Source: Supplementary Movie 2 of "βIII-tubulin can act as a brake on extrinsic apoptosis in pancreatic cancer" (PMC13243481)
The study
The authors lower the microtubule protein βIII-tubulin with siRNA in human pancreatic ductal adenocarcinoma cells and examine cell survival, responses to death ligands such as TRAIL, and the behaviour of the TRAIL receptors DR4 and DR5.

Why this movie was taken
It is the fast live recording used to study receptor dynamics at the cell membrane. MiaPaCa2 cells stably express DR5 (death receptor 5) tagged with GFP (green). They are imaged by total internal reflection fluorescence (TIRF) microscopy, which shows only a thin layer at the membrane next to the glass, 48 h after transfection. Left panel: control non-silencing siRNA (ns-siRNA). Right panel: βIII-tubulin siRNA (βIII-Tub siRNA). No TRAIL is mentioned for this recording. Exposure was 50 ms, with 1000 frames acquired per field; the printed clock runs from 0 to 56 s. Scale bars 10 µm. Brightness differs from cell to cell within each panel.

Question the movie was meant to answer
How is DR5 distributed at the cell membrane and how does it move over about a minute, and does this differ between control and βIII-tubulin siRNA cells?

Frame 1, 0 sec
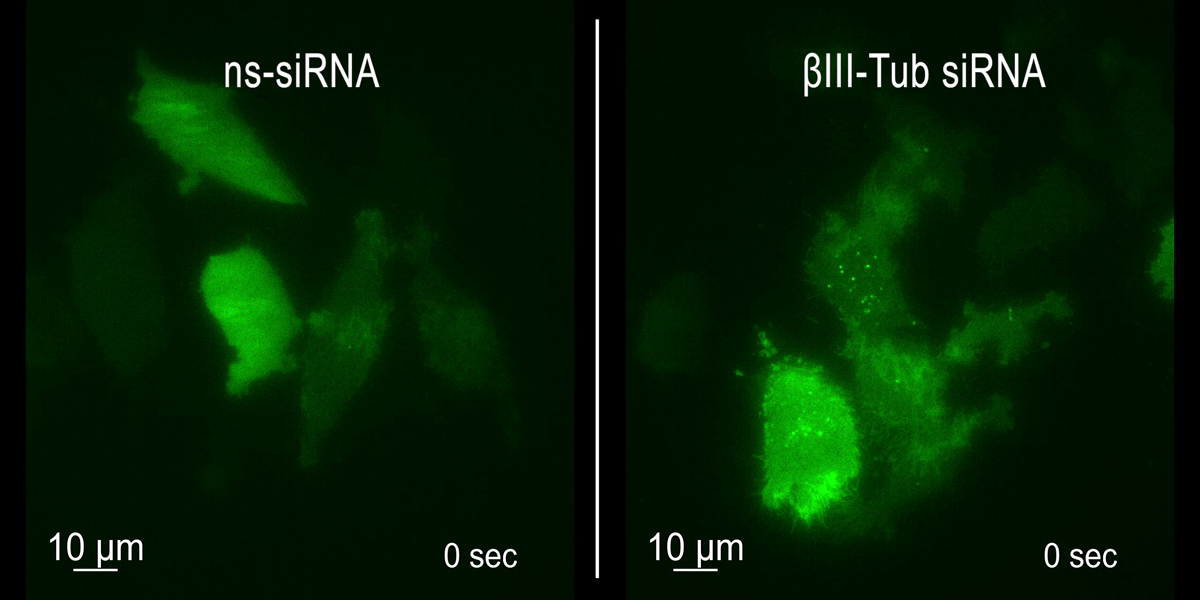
DR5 is a transmembrane TRAIL receptor. Bringing DR5 molecules together lets their intracellular death domains recruit FADD and caspase-8, so how the receptor is arranged in the membrane can set how readily a cell dies. New DR5 reaches the surface in vesicles and leaves by endocytosis; in other cells microtubules carry much of this traffic. The experiment asks whether losing one tubulin isotype, βIII, changes DR5 arrangement or movement without any mentioned TRAIL.

In control cells, DR5-GFP is spread mostly evenly through the basal membrane zone, with only a few small spots in the dimmer spindle-shaped cell. In the knockdown field, several cells also carry discrete bright puncta on this diffuse pool: over a dozen in one moderately dim cell, and a central group in the brightest cell. That the dim cell has so many argues against high expression alone producing them. DR5 also marks the fine, filopodia-like or retraction fibres at the brightest cell's margin, as a membrane protein would.

The puncta may be receptor clusters in the plasma membrane or DR5-loaded vesicles just beneath it; TIRF light reaches both, and a still frame cannot separate them. Their movement should help. Overall brightness reflects expression and adhesion, so it is not a fair comparison between treatments.

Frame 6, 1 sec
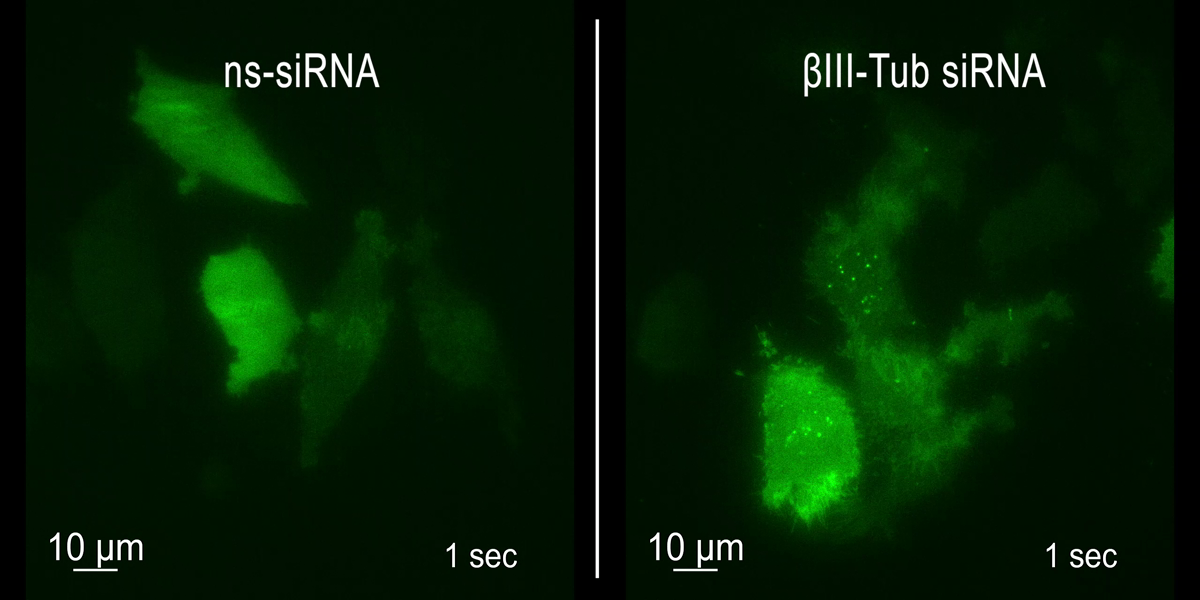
DR5 puncta in the knockdown field mostly hold their places over this first half second, so most of this DR5 is held still, probably as receptor clusters confined in the membrane or as docked vesicles. In the moderately dim cell every clear punctum stays within about 0.2 µm. In the brightest cell most do the same, and the largest clear shifts are only about 0.3–0.4 µm. Its visible change is local: a single spot on the flank facing the neighbouring cell gains a second spot about 1 µm away, which may have split off or come up into the TIRF layer.

Steps this small do not tell vesicles from clusters, because either could jitter by that much. If vesicles are involved, their tracks are probably still there: in MiaPaCa2 cells βIII-tubulin siRNA left the other major β-tubulins and the microtubule network intact (PMC4385848).

Control cells keep their mostly diffuse DR5, and the small spot in the spindle-shaped cell stays put. Slight dimming in both fields is probably photobleaching rather than receptor loss.

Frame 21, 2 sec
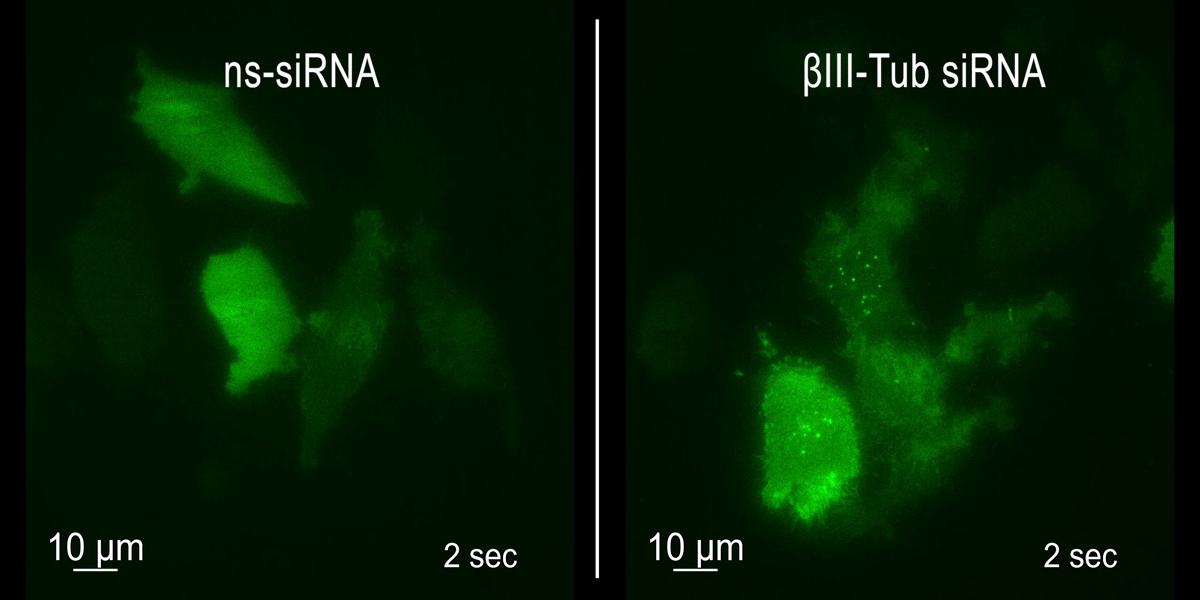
DR5 gathers at one new place in the brightest knockdown cell while most other puncta hold. About 4 µm below the central group, a spot already faintly present half a second into the recording brightens severalfold without moving more than about 0.4 µm. It therefore did not travel in from the row on the group's flank. A DR5-carrying vesicle rising toward the membrane would look like this, and so would receptors collecting at a fixed point. It does not burst into a spreading patch, so nothing here shows fusion with the plasma membrane. Over the same period the short row on the group's flank dims and breaks up.

In the moderately dim cell most puncta stay within about 0.3 µm for nearly two seconds, and one on the flank creeps about 0.6 µm. They look tethered, as docked carriers or confined clusters would.

Control cells still show mainly diffuse DR5, with the one small spot of the spindle-shaped cell in place. Individual receptors could be diffusing within the even signal without being resolved.

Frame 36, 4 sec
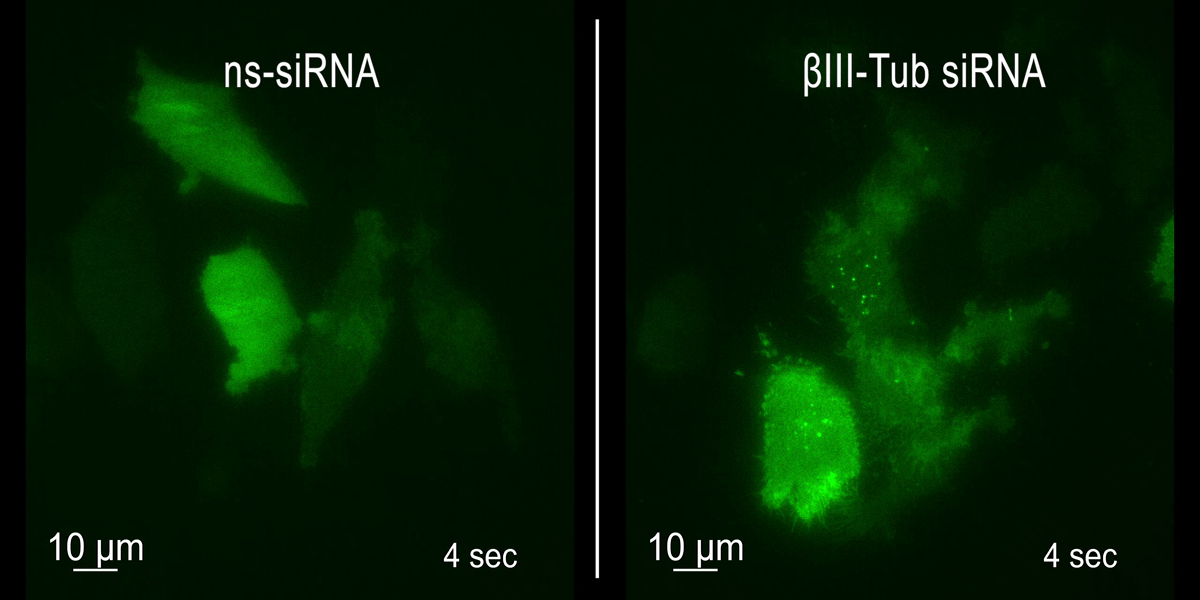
DR5 puncta in the knockdown cells are now being exchanged as well as held. In the moderately dim cell, one punctum at the edge of the group loses more than half its signal within about half a second and is barely visible a second later, while its neighbours keep their places. Because they persist, photobleaching or a focus change cannot easily explain the loss. A DR5 vesicle may have moved deeper, beyond TIRF reach; dispersal of a cluster or fusion with the membrane is also possible, but no spreading patch is visible. So the tethered population is not permanent.

In the brightest cell, the isolated lower punctum drifts a little over 1 µm toward the central group as it fades, at roughly 0.7 µm/s. Within the group one punctum strengthens while another about 1 µm away fades, so two structures may be merging or one replacing the other. The brightest punctum stays fixed.

Control cells keep mainly diffuse DR5, with no clear punctum arriving or leaving.

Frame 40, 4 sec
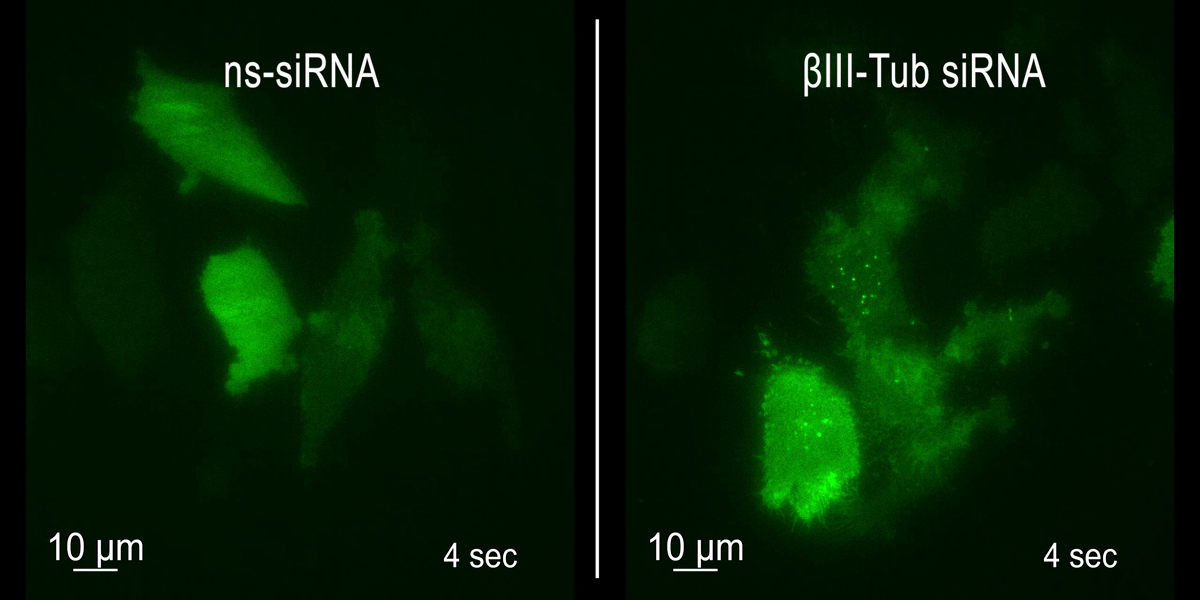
DR5 offers no new evidence at this moment, because the film is still showing the same recorded image as at the previous one. The matching positions of the puncta in both knockdown cells, and of the fibres beside the brightest cell, therefore cannot be read as stability. They also cannot show whether the earlier losses and shifts were lasting or flicker.

The film shows a new image only about every 0.56 s. A carrier that ran or docked for less than that would be missed or appear as a jump. The control cells' diffuse DR5 is likewise uninformative here.

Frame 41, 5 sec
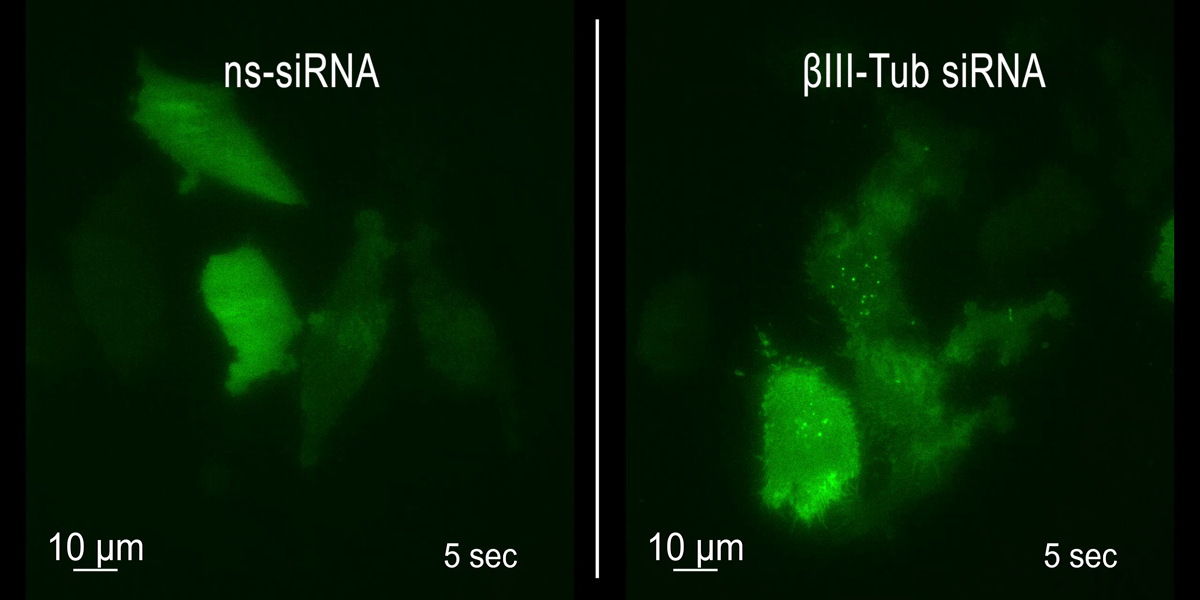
DR5 puncta in the brightest knockdown cell change in signal more than in position over this half second. On the flank facing the neighbouring cell, one member of the pair keeps its place to within 0.1 µm and looks slightly elongated, while its partner is no longer resolved beside it. The partner may have dimmed or moved against it, so this does not show fusion. The brightest punctum below them does not move.

The isolated lower punctum loses more than half its remaining signal while shifting less than half a micrometre further toward the group. It is one structure fading along a short path, not a carrier making a long run. A vesicle sinking out of the TIRF layer would fit, as would a dispersing cluster.

The moderately dim cell keeps nearly all its puncta within about 0.4 µm, although one near its top weakens. Control cells remain diffuse; the small spot in the spindle-shaped cell stays in place and is weakening.

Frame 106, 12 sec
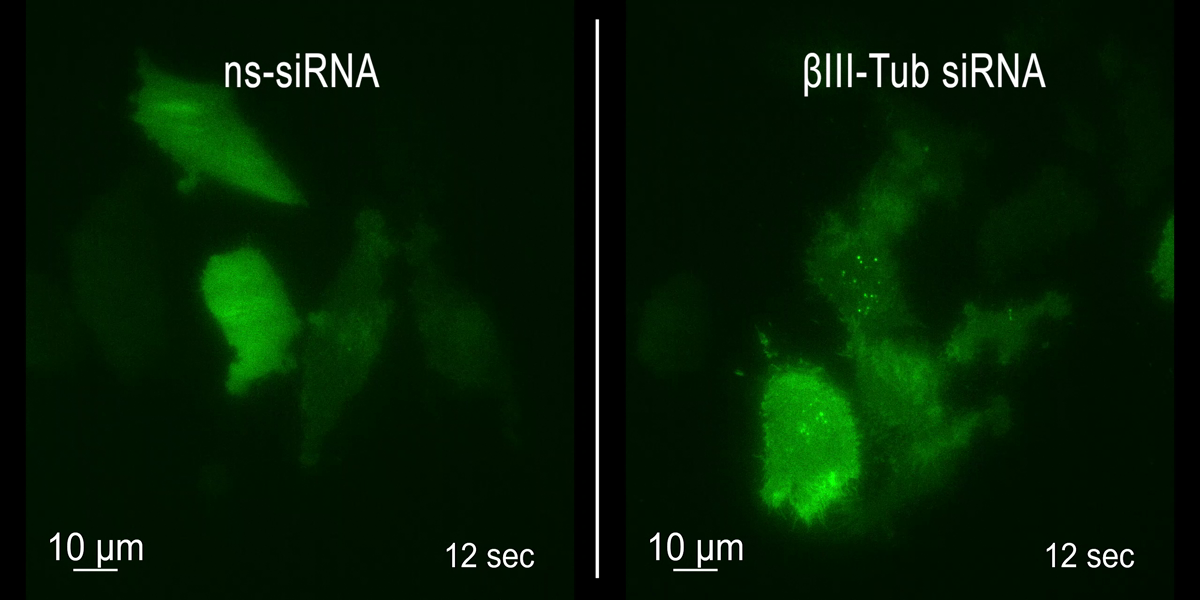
DR5 is lost from long-held places and gathers at others in both knockdown cells over these seven seconds. In the brightest cell, the punctum that was brightest and fixed from the start dims by about a third around 6 s and is gone by about 11 s. At about that time another becomes prominent at the top of the flank facing the neighbouring cell, and the rest of the group loosens.

In the moderately dim cell, an outer-flank punctum fades by about 9 s and the isolated one near the lower border by about 8 s, while the core stays. At about 10 s a bright punctum appears within about half a second, roughly 1 µm from the place vacated near 3 s. The nearest neighbour is still there, so this is a new arrival rather than that neighbour moving. Losses beside persisting puncta argue against bleaching as the cause.

Thus βIII-tubulin knockdown has not frozen DR5 structures; the microtubule network left intact in such cells (PMC4385848) or actin could move them. The row in the neighbouring lamella stays put.

Control cells stay mainly diffuse, but the small spot in the spindle-shaped cell weakens near 5–6 s and recovers in place, so faint punctum turnover occurs there too.

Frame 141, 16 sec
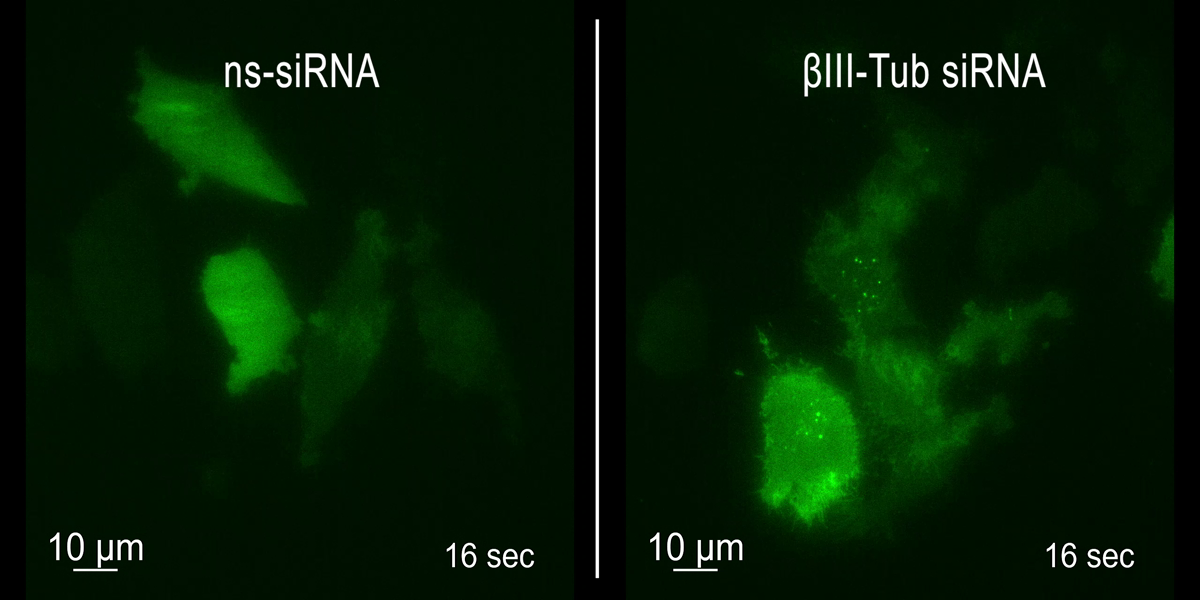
A DR5 site in the brightest knockdown cell fills again. About 0.6 µm from where the brightest punctum was lost near 11 s, a punctum rises over roughly two and a half seconds and then holds its place. This may be a preferred spot for docking or clustering, or the same structure may have withdrawn a short way from the membrane and come back. On the far side of the group the loose signal weakens, leaving two puncta about 2 µm apart. The bright upper punctum and its partner shift by about 0.7 µm or less. Gains and losses within one cell cannot both come from bleaching or focus drift.

In the moderately dim cell the upper pair stays within about half a micrometre. Lower down, one punctum is lost and another dims beside others that hold, and a spot on the flank becomes distinct. That supports temporary holding at individual sites.

The lamellar row still holds. In the control field, the one clear small spot of the spindle-shaped cell is lost by about 14 s, so exchange is not confined to the knockdown field, although it is far rarer and fainter there.

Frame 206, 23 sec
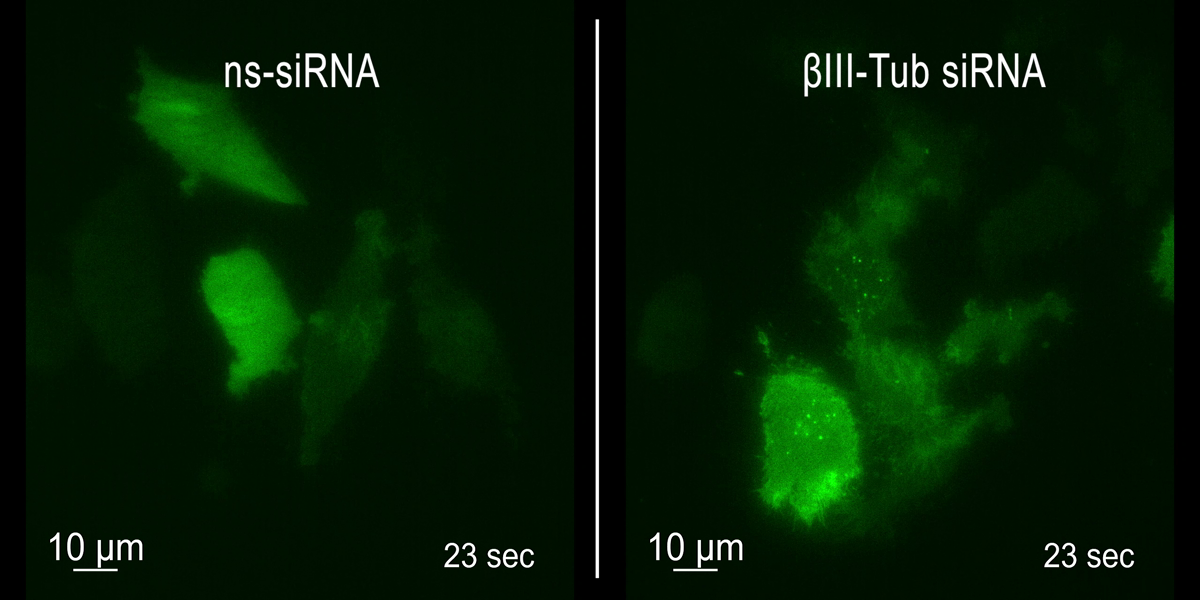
One DR5 punctum in the brightest knockdown cell now drifts steadily while others stay held. The bright upper one moves about 2 µm across the group in seven seconds, roughly 0.3 µm/s. Microtubule-driven endosomes in HeLa cells make long runs at 1–2 µm/s (PMC3167862), so this is slower than free motor transport; a carrier under constraint, moved by actin or in short steps, or a cluster dragged in the membrane would fit. Beneath it, the refilled neighbour-side punctum and the two far-side ones keep their places.

An elongated spot on the far flank brightens near 17 s, slides about 1 µm in two to three seconds and fades by about 21 s, without running into the group. New spots near both flanks make the group look wider at 23 s, but the number of clear puncta just fluctuates around eight, so no lasting replenishment is shown.

In the moderately dim cell, the upper pair, anchored until about 20 s, weakens while several lower puncta persist. The lamellar row still holds.

A DR5-marked fibre beside the bright cell has remodelled into a small loop, so its membrane is not fixed. Control cells keep diffuse DR5 without a new clear punctum.

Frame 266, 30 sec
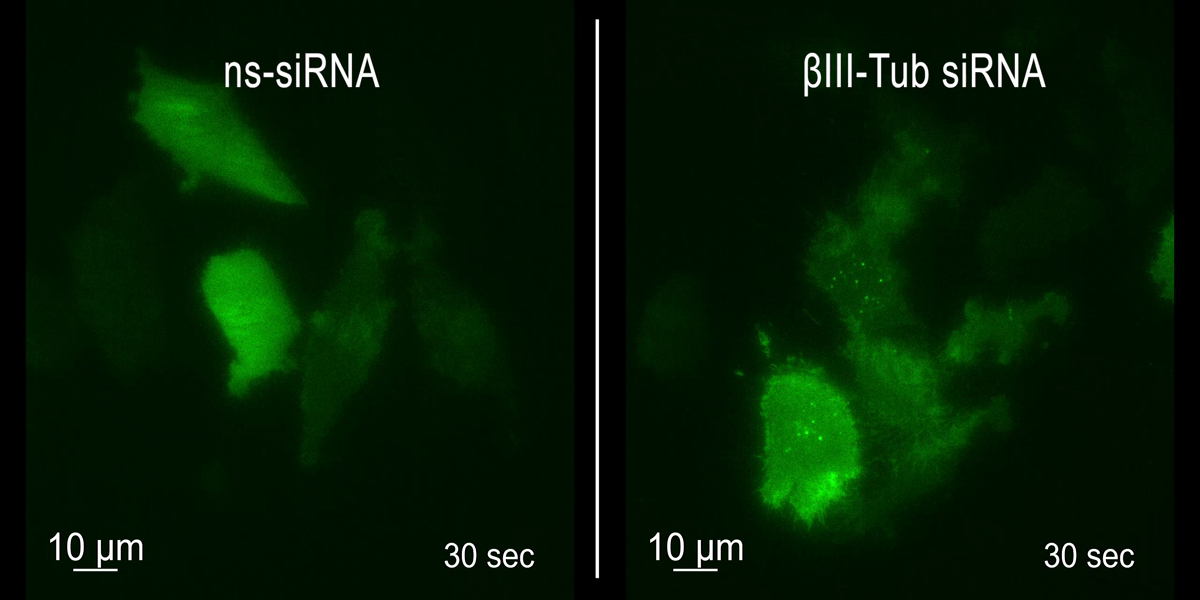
DR5 structures in the brightest knockdown cell separate into a held set and an exchanging set. Three puncta in the lower part of the central group each stay within roughly half a micrometre of their places for all seven seconds, with the far-side two closing from about 2.5 to 1.8 µm apart. The punctum that had been drifting across the upper part dims and is lost within about a second near 24 s, and other loose spots there fade. The trio's persistence makes bleaching or lost focus an unlikely cause. A carrier leaving the TIRF layer would fit this loss, although cluster dispersal is possible.

The moderately dim cell behaves similarly: puncta on the flank and in the middle and lower parts of its group stay put, while the upper ones fade or shift by about 1 µm and a new one brightens on the opposite flank near 25 s. Temporary tethering thus operates in both cells.

The lamellar row remains in place but is fainter, as gradual bleaching would make it. Control cells keep diffuse DR5 without resolved punctum movement.

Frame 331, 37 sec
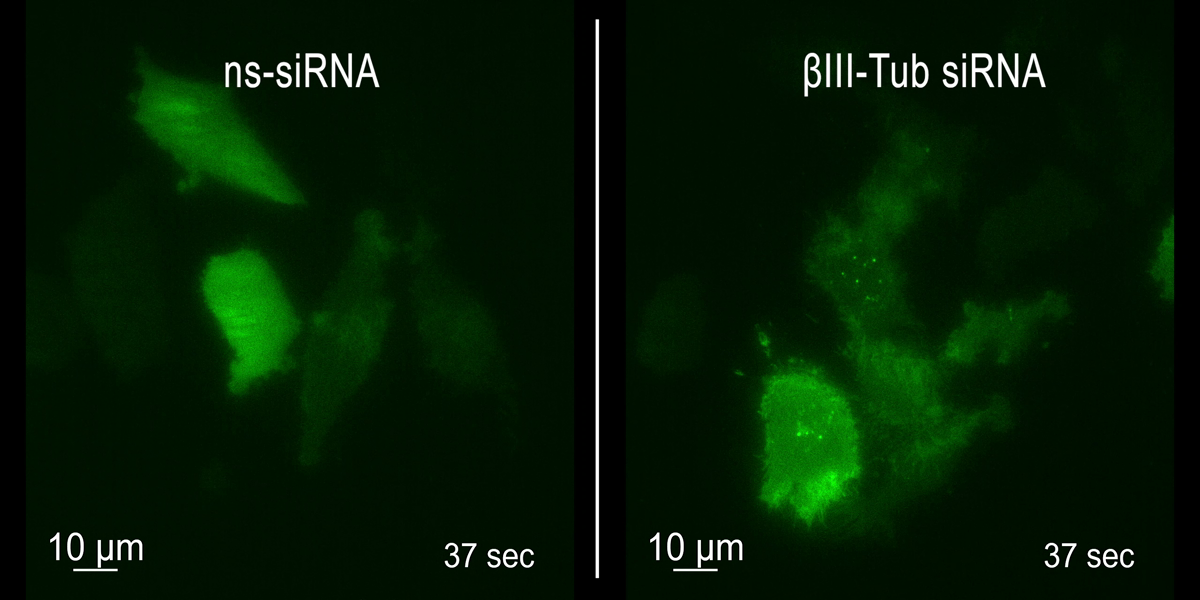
DR5 gains at one held site in the brightest knockdown cell while the trio keeps its spacing. The far-side member brightens by well over half between about 35 and 37 s without leaving its place, and its partner stays about 2 µm away throughout, so the two neither dock nor fuse. More DR5 may be gathering there, the structure may have come closer to the membrane, or an unresolved carrier may have joined it. The neighbour-side member holds. The looser spots above keep exchanging, and the uppermost is gone by about 33 s.

In the moderately dim cell, middle and lower puncta stay put, while a long-held flank punctum falls to about half its brightness in the last one to two seconds. Two others brighten sharply near the top, one at about 33 s and one at about 37 s, each close to where a punctum had faded more than five seconds earlier. They appear in place rather than by visible travel, so the same sites may be used again, or the same structures may be moving in and out of the TIRF layer.

The lamellar row persists. Control cells keep diffuse DR5 without resolved punctum movement.

